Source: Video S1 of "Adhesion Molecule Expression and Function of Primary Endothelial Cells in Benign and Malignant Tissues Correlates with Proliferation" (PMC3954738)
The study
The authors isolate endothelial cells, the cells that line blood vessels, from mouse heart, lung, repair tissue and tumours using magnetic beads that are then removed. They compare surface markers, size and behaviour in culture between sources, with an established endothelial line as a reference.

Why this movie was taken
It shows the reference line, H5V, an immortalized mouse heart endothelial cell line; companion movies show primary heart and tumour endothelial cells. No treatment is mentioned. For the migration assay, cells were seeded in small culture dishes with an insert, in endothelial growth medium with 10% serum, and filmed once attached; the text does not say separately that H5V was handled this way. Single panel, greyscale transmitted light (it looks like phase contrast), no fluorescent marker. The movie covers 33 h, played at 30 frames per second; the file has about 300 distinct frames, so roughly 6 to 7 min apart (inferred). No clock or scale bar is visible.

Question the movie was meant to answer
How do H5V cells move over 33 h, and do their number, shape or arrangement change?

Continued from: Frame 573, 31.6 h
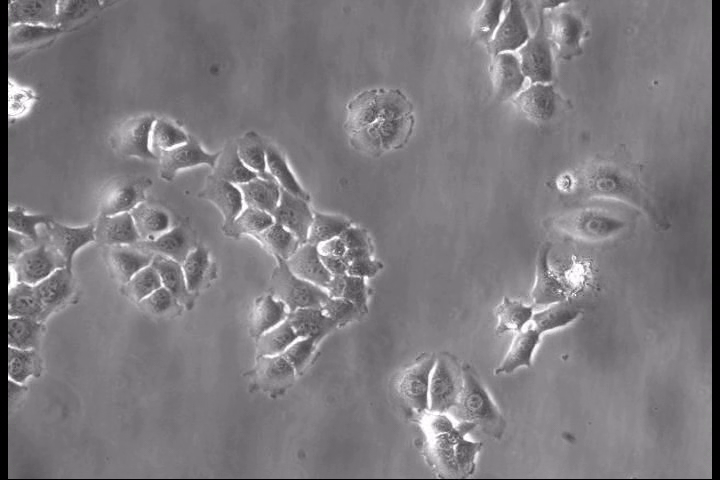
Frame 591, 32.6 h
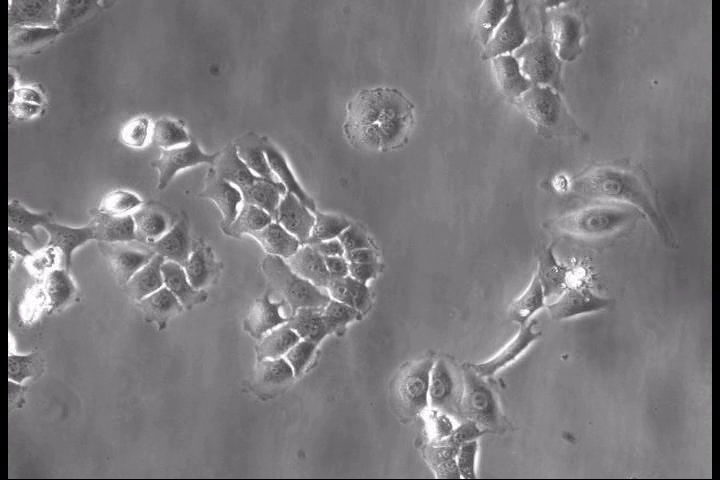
H5V cells are still dividing at the end, and migration adds one last link. In the left-edge group, a lower cell rounds by 32.1 h and its neighbour above by 32.4 h; at 32.6 h both are blebbing and irregularly lobed, probably cleaving. In the bottom group, the bright cell becomes two-lobed by about 32.2 h. The upper-left trio's outer cell and the left patch's top cell, both flat at 32.4 h, are suddenly rounded or lens-shaped, probably entering mitosis.

One rosette cell sends a long arm toward the bottom group, touches it by about 32.4 h, and is drawn into a slender bridge, probably by rear contraction pulling against new front adhesions. The large cell's remains stay granular and unspread, strengthening the case for death.

Over this time, about twenty scattered cells have become roughly eighty, mostly in cohesive islands. Travel stays local, so growth and retained contacts shape the arrangement more than long-range migration, yet no continuous monolayer has formed.

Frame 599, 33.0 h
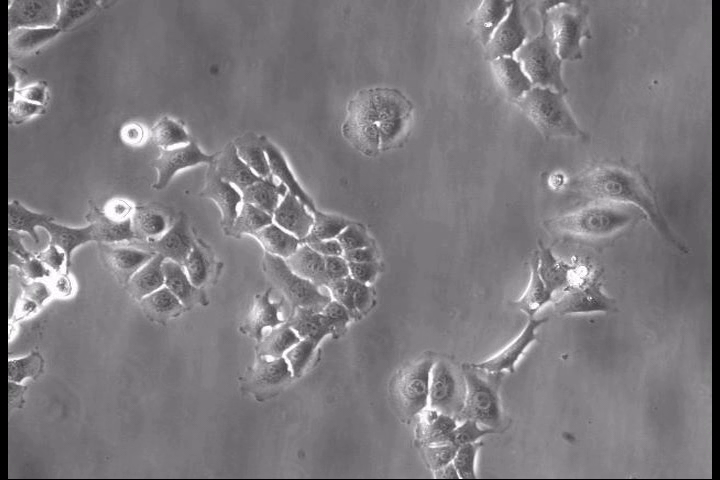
H5V cells end the film still cycling. The two cells flagged in the left groups become spheres by 32.7–32.8 h, one at the outer end of the upper trio and one atop the patch. Both stay single at 33.0 h, so they are probably in mitosis before cleavage. The patch cell keeps a thin thread to its surroundings, probably a retraction fibre that could guide re-spreading.

In the left-edge group, the blebbing lobes flatten from 32.8 h into small, angular cells, supporting my reading that both were cleaving. The flat cell beside them then contracts brightly by 32.9 h, perhaps entering mitosis next, although pulling by re-spreading neighbours could look alike. In the bottom group, the bright cell's site also flattens into small cells, consistent with completed division.

The slender bridge to the rosette holds, its lower end broadening against the bottom group, probably as adhesions there mature. The large cell's remains stay compact and granular, still favouring death.

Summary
H5V cells turn scattered single cells into multicellular islands, mainly by dividing and keeping their daughters close. At 0.0 h about twenty spread, often polarized cells lie singly or in pairs. Through the film, cells round up, cleave and usually re-spread within one to two hours, probably by releasing and rebuilding integrin adhesions. Early on, some daughters separate. From about 8–10 h most stay touching, perhaps held by cadherins that phase contrast cannot show. Short-range crawling then joins islands: two groups make a chain of eight by 13.8 h and a chain of ten by about 15.6 h. Divisions inside groups, clustered around 18–22 h, thicken the chain, although the left chain splits at 19.4 h, so links remain reversible. Re-spreading cells bridge the left groups by 30.1 h, and a migrating cell bridges to the bottom group by 32.6 h. Growth is uneven: the large cell never divides and apparently dies at 30.6 h, while the two spindles at upper right survive all 33 h undivided. One cell in the bottom group stays rounded for almost four hours before splitting, apparently into three. Cells are still rounding for division at 33.0 h.

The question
The movie answers this clearly for number and arrangement, but only partly for movement. About twenty cells become roughly eighty (0.0 versus 33.0 h), a doubling time near 16 h if little migration crosses the field edge; lineages followed from birth to next division mostly take about 11–15 h. Separate cells become cohesive islands (15.9, 20.7 and 28.5 h) without forming a monolayer. Many spindles and fans give way to smaller, packed polygons, though spindles persist at free edges. Cells extend, retract, turn and reverse, but mostly travel locally: the top-centre lineage hardly leaves its starting place, and the two undivided upper-right cells end only one to two cell lengths from where they began. Population speed and persistence need tracking and a scale. One field cannot show how H5V differs from primary cells, or separate intrinsic motility from medium and substrate effects. H5V is also transformed by polyoma middle-T oncogene [PMC2149920], so its growth need not represent normal endothelium.

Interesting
1. Sisters often divide nearly together, but not always. The top-centre pair, born near 5.7 h, divides at about 19.9 and 20.6 h; the pair from the compact cell, born near 7.7 h, at about 22.3 and 22.5 h; the pair below the large cell, born near 15 h, at about 26.1 and 26.4 h. In contrast, of the bottom-group sisters born near 1.3 h, one divides at 28.2 h and the other has not by 33.0 h. Similar cycle lengths in sisters are known from many cell types and may reflect inherited regulators [PMC7018508]. Moderately sure. Test: lineage tracking with a FUCCI cell-cycle reporter, comparing sisters with unrelated neighbours.

2. The large cell never divides, then fragments at 30.6 h. It may have been senescent or polyploid. It is not the only non-divider, but it is the only one clearly lost. Sure it did not divide; fairly sure it died; cause unknown. Test: DNA-content and senescence staining across cell sizes, plus a live caspase reporter.

3. Mitosis may help maintain and build links. A thin thread joining the lower trio to the chain becomes a broad cell bridge as a daughter re-spreads (20.1–20.7 h). Retained fibres could guide re-spreading, though ordinary lamellar extension could do the same. Low to moderate confidence. Test: image VE-cadherin and membrane labels live, then cut threads by laser or block cadherin during mitosis.

